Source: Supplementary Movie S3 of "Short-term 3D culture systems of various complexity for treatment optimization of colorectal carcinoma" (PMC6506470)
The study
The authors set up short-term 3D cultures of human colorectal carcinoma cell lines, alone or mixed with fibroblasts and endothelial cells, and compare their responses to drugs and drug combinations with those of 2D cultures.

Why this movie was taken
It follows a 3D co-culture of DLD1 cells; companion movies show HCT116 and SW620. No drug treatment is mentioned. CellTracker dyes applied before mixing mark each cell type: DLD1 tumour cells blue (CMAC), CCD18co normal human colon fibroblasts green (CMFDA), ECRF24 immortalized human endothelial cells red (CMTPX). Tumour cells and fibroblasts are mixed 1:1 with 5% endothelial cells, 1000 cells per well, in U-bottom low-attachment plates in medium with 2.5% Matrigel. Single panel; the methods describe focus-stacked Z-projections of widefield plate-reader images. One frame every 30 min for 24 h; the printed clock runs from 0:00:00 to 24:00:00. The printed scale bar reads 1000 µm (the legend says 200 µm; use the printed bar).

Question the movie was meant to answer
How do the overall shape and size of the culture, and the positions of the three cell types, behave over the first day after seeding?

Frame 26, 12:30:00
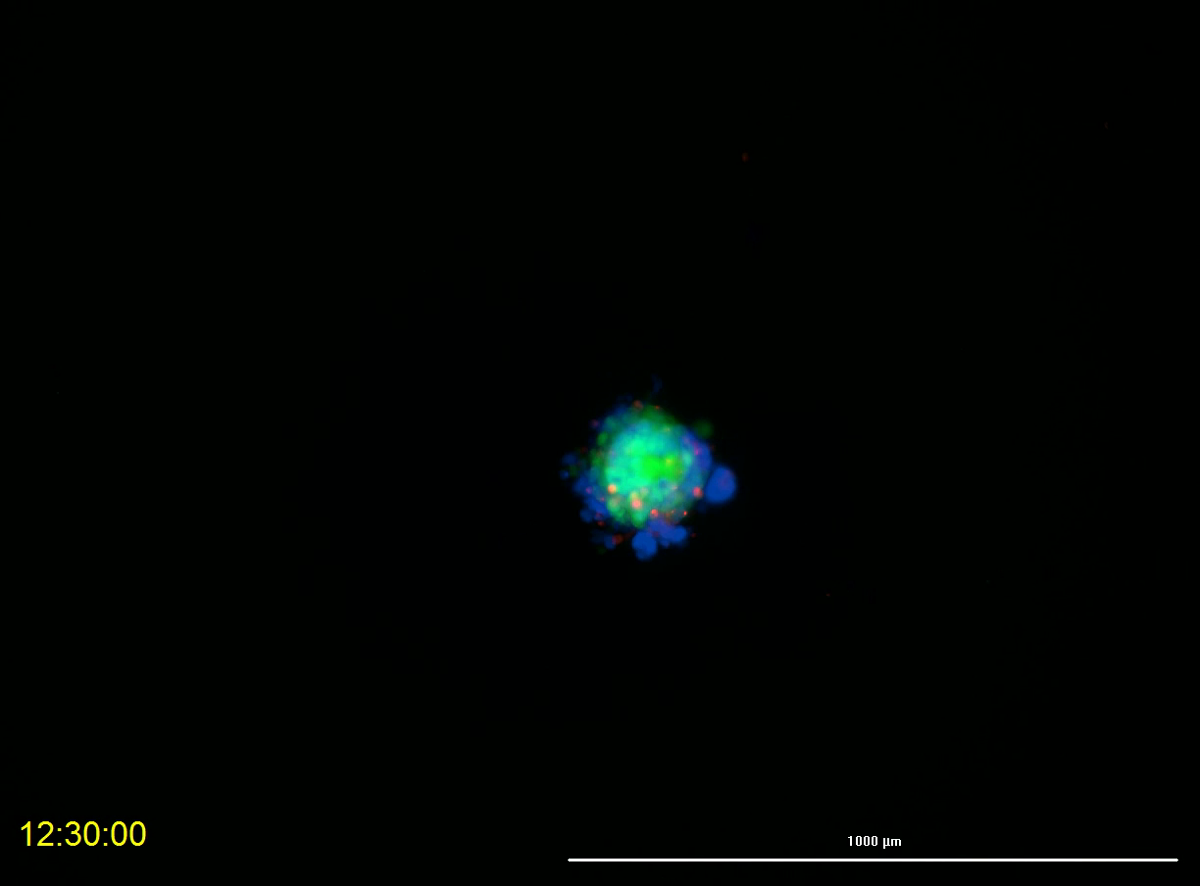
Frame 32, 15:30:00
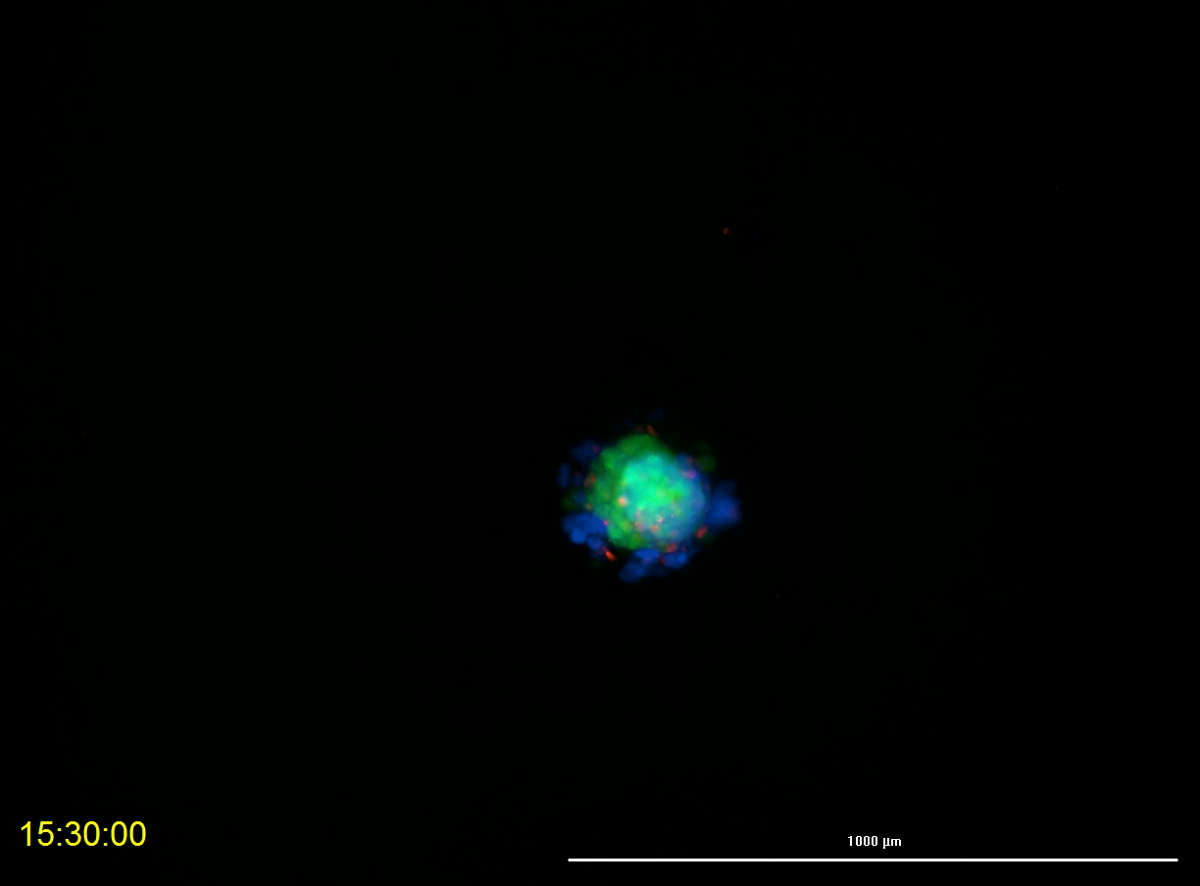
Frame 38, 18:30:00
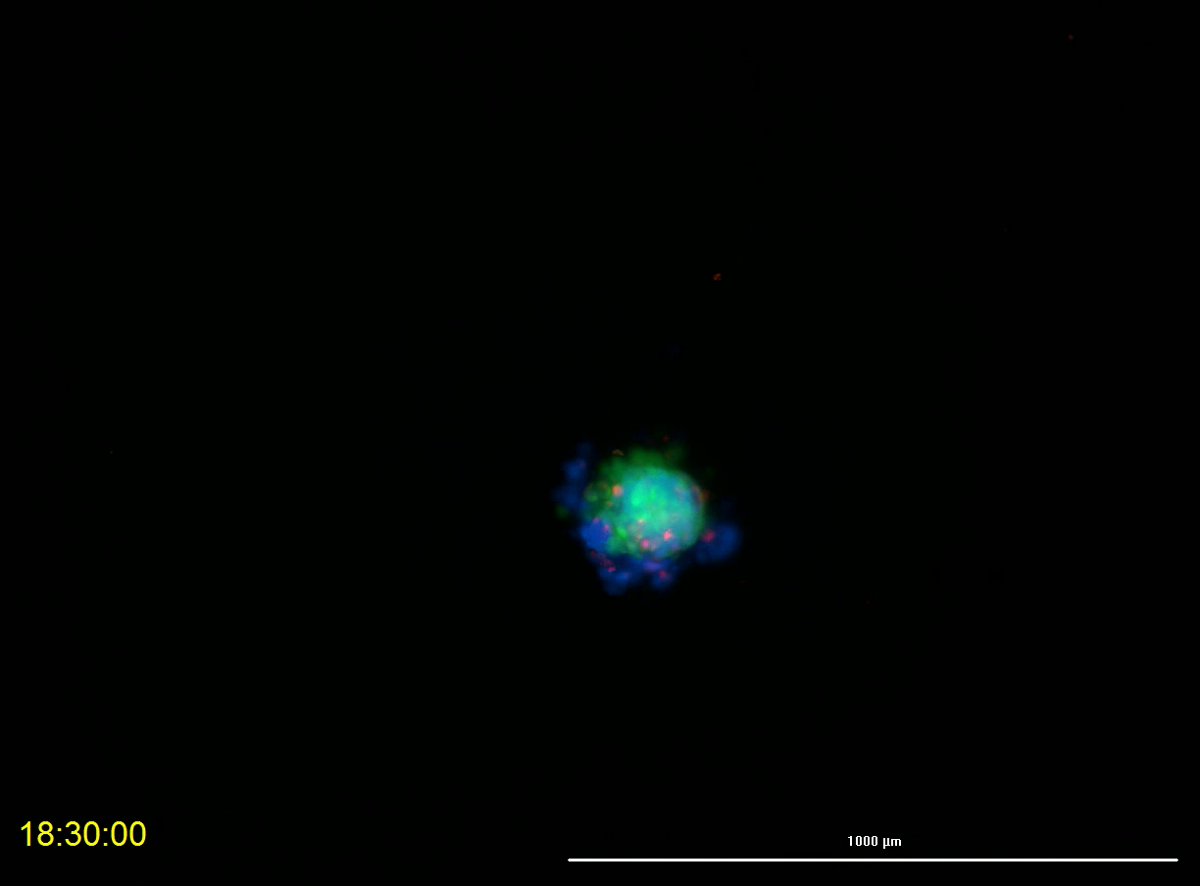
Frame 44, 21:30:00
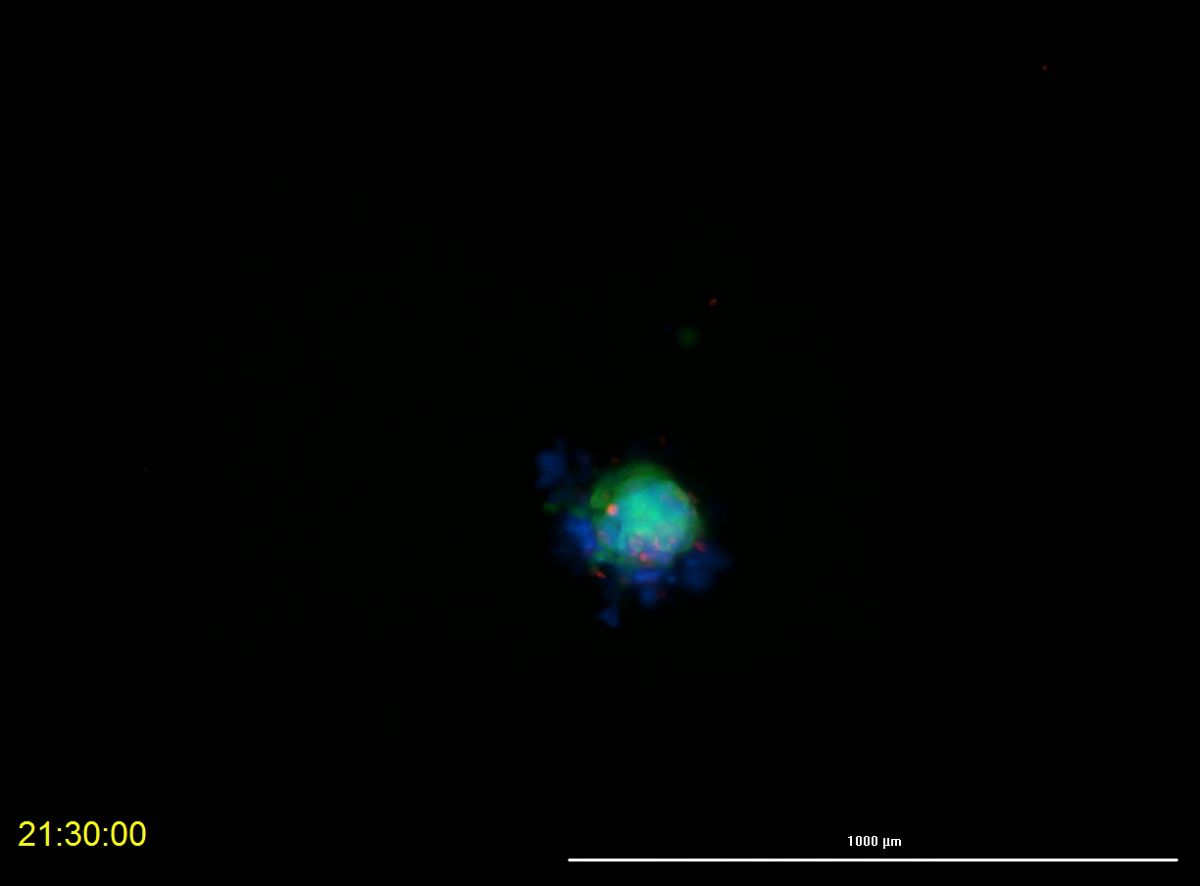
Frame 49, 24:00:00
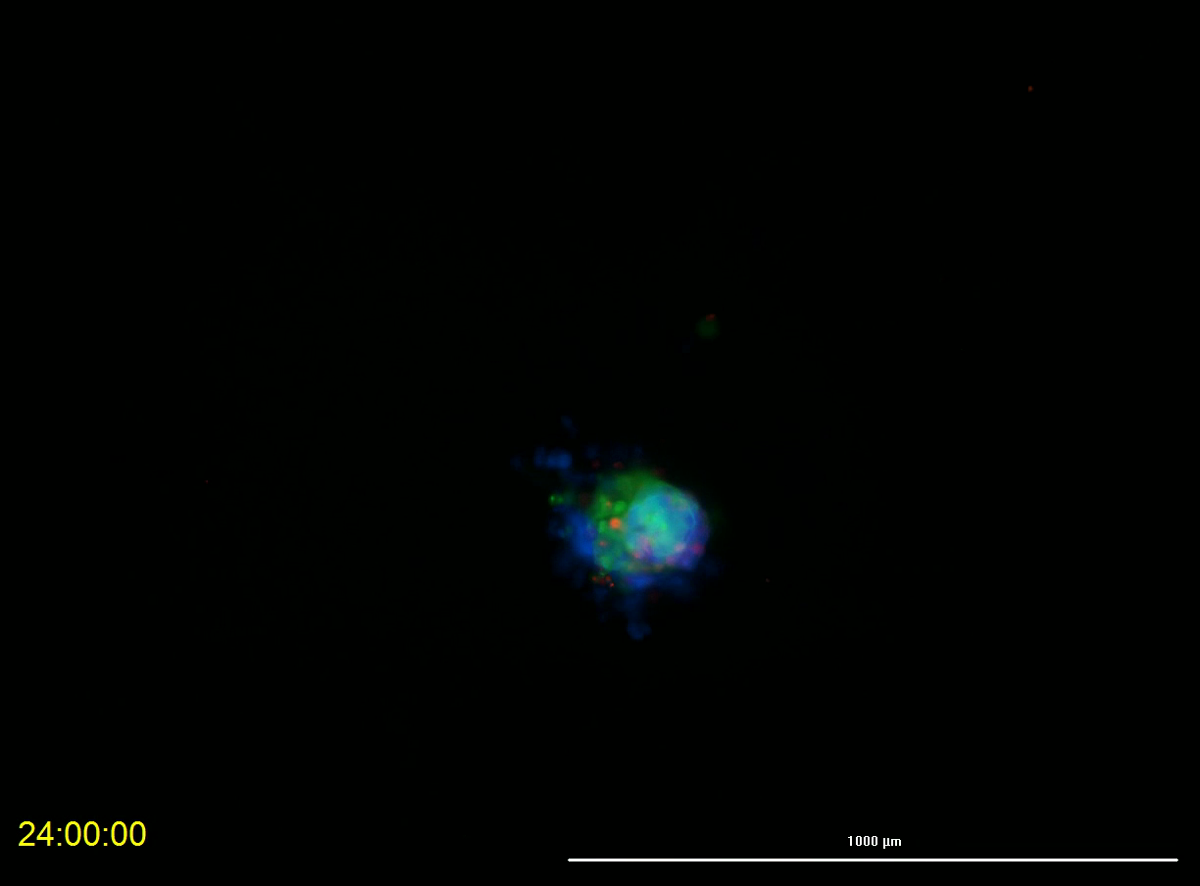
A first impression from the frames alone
The compact body becomes two-sided: a smooth round dome against a separate fibroblast shoulder. Frames: the overlap domain gains a round, sharp edge by about 13:30-15:30, stays near 125-150 µm, and sits increasingly off-centre, so by 24:00 it looks like a ball set against or into a fibroblast mass. Established: partial engulfment (Janus shapes) is an expected outcome in adhesion- and tension-based sorting, distinct from core-shell. Inference: the culture may pass from fibroblast core with tumour shell toward partial engulfment, or a mixed epithelial-stromal ball may separate from excess fibroblasts. The summary reports both companion lines as compact at 24:00, so the lobed outcome may depend on the cell line.

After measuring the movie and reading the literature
Tumour cells round up beside the fibroblasts
In the one filmed DLD1 culture, a ring of colon-cancer cells filled in at about 12-18 hours to give a smooth disc about 0.12 mm wide with a fibroblast-rich mass on one side; the paper already describes a later lobed form of this culture.

What cannot be tested comes first: there is one DLD1 movie, in widefield projection, so repeatability, 3D arrangement and mechanism are open.

What is seen, in 1 of 1 DLD1 wells, is that tumour cells lie mainly round the outside of a fibroblast mass early on. By about 12 h part of the blue band is a ring with a hole over bright fibroblasts; by 18 h it is a filled disc. Hole area falls from 3,416 um2 at frame 26 to 0 at frame 37, while the outer diameter goes from 144 to 124 um. A green-only shoulder stays on its left, generally reaching 50-67 um past the blue edge. Dome and shoulder are both present.

Two parts of the description fail. The dome does not move steadily off-centre: its offset rises to 34 um at 15:30, drops to 12-13 um at 19:30-21:00 and reaches 41 um only at the end, and at the dip green spreads to the other side too. And the edge does not sharpen. The flat blue face is partly display clipping. A changed viewing angle could explain the varying offset; the flow test did not decide. Green persists in the disc, at the end as bright as in the shoulder, so the ball cannot be called pure tumour.

By eye, 0 of 2 companions show the same smooth disc at 24 h. The numbers are less clean. HCT116 has a coarse blue domain of 95-104 um at frames 44-48, still with a hole, and one threshold does not separate it from DLD1. A cell-line contrast is therefore weak, and the paper says HCT116 is lobed by day 2.

The best explanation is ordinary: DLD1, which alone forms a smooth sphere within a day, coheres and segregates to the side of the stromal mass. The source reports the later state: two spherical growths joined mostly through fibroblasts and endothelial cells, shown in Fig. 3, with smooth DLD1 lobes beside a loose mass in Fig. 4D. That the dome becomes such a lobe is inferred. Outside the paper, HT29 and fibroblasts without confinement separate into adjoining spheroids (PMC10869726).

What is left is the first-day route, rim to ring to one-sided disc. A sheet spreading over the near face of a fibroblast core remains a live rival. Confocal imaging of several DLD1 wells at 8, 12, 18 and 24 h would decide.

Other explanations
1. Changed viewing angle of an already one-sided body. About 50% as the explanation of the CHANGE in eccentricity only, not of the dome. For: rise, dip and rise of offset; blurred satellites suggest different heights. Against: disc and shoulder texture flow mostly together, about 1 px per frame apart at frames 46-48. That flow test is weak, so not excluded.
2. Tumour shell spreading over the near face of a fibroblast core, seen obliquely. About 20%. For: the ring-to-disc sequence is what such a sheet would give; green remains in the disc; shoulder partly encircles it at frames 39-43. Against: green protrudes more than 50 um past a defined blue edge on one side from frame 29 on, at nearly every frame, which a complete shell would not give.
3. Mixed tumour-fibroblast ball separating from excess fibroblasts. About 10%. For: disc green equals shoulder at frame 49. Against: disc green falls faster than shoulder green; DLD1 lobes are dark in green at day 2 and 5.
4. Display or focus artefact for the whole shape. About 5%. For: blue is clipped. Against: found at thresholds 100, 120, 130 and at relative 0.6 and 0.75; the HCT116 movie, clipped to the same level, lacks the smooth disc by eye.

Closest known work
NEAREST: PMC6506470 (source, opened): same cell mix, spherical growths joined by fibroblasts at day 2 and 5. What is left as new: only the first-day route, rim then ring then filled disc beside a fibroblast shoulder, in one well.
NEAREST OUTSIDE: PMC10869726 (passages opened): HT29 colon cancer cells and NIH3T3 fibroblasts without confinement segregate into adjoining separate spheroids; HCT116 and NIH3T3 also segregate. Differs: other lines, days not hours, no preceding tumour rim described in the passages read.
PMC7788919 (passages opened): embryonic stem-cell aggregates whose sorting pattern changes with time. Differs: E-cadherin-deficient stem cells, inner and outer positions swap.
PMC6056662 (passages opened): CRC spheroids with fibroblasts and endothelial cells; no matching shape in the passages read.
PMC10352797 (passages opened): review citing the source for endothelial position; no matching shape there.
Hits in checks were otherwise seen as titles and openings only.

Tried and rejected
A fixed blue threshold of 130 gave fragments at frames 14-24 and 28; repeated at 100 and 120 and with relative thresholds. A check, the first try at the relative hole test, returned no output and was rerun as a check.
Offset from the whole-signal centroid is pulled by blue satellites, so the green centroid was used. Optical flow for tumbling was inconclusive. The brightest red spot jumps about 30 px at frames 43-44, so identity is unsure and it was not used.
COMPANION TEST IS MIXED. Largest filled blue circle at frame 49, at 0.65/0.8 of p99: DLD1 110/97 um, HCT116 70/37, SW620 41/28; but at 0.5 HCT116 gives 118 against DLD1 121, so that level does not separate them. Filled domain at 0.75: HCT116 104 um (frame 44) and 95 um (48), solidity 0.94-0.95, hole 0.07-0.13, against DLD1 116-122 um, solidity 0.97-0.98, hole 0; at 0.6 HCT116 is 119-141 um from frame 32 on. SW620 gave none at either level, but its blue is not clipped at the same level and its p99 varies from 162 to 230, so relative thresholds are not equivalent there.

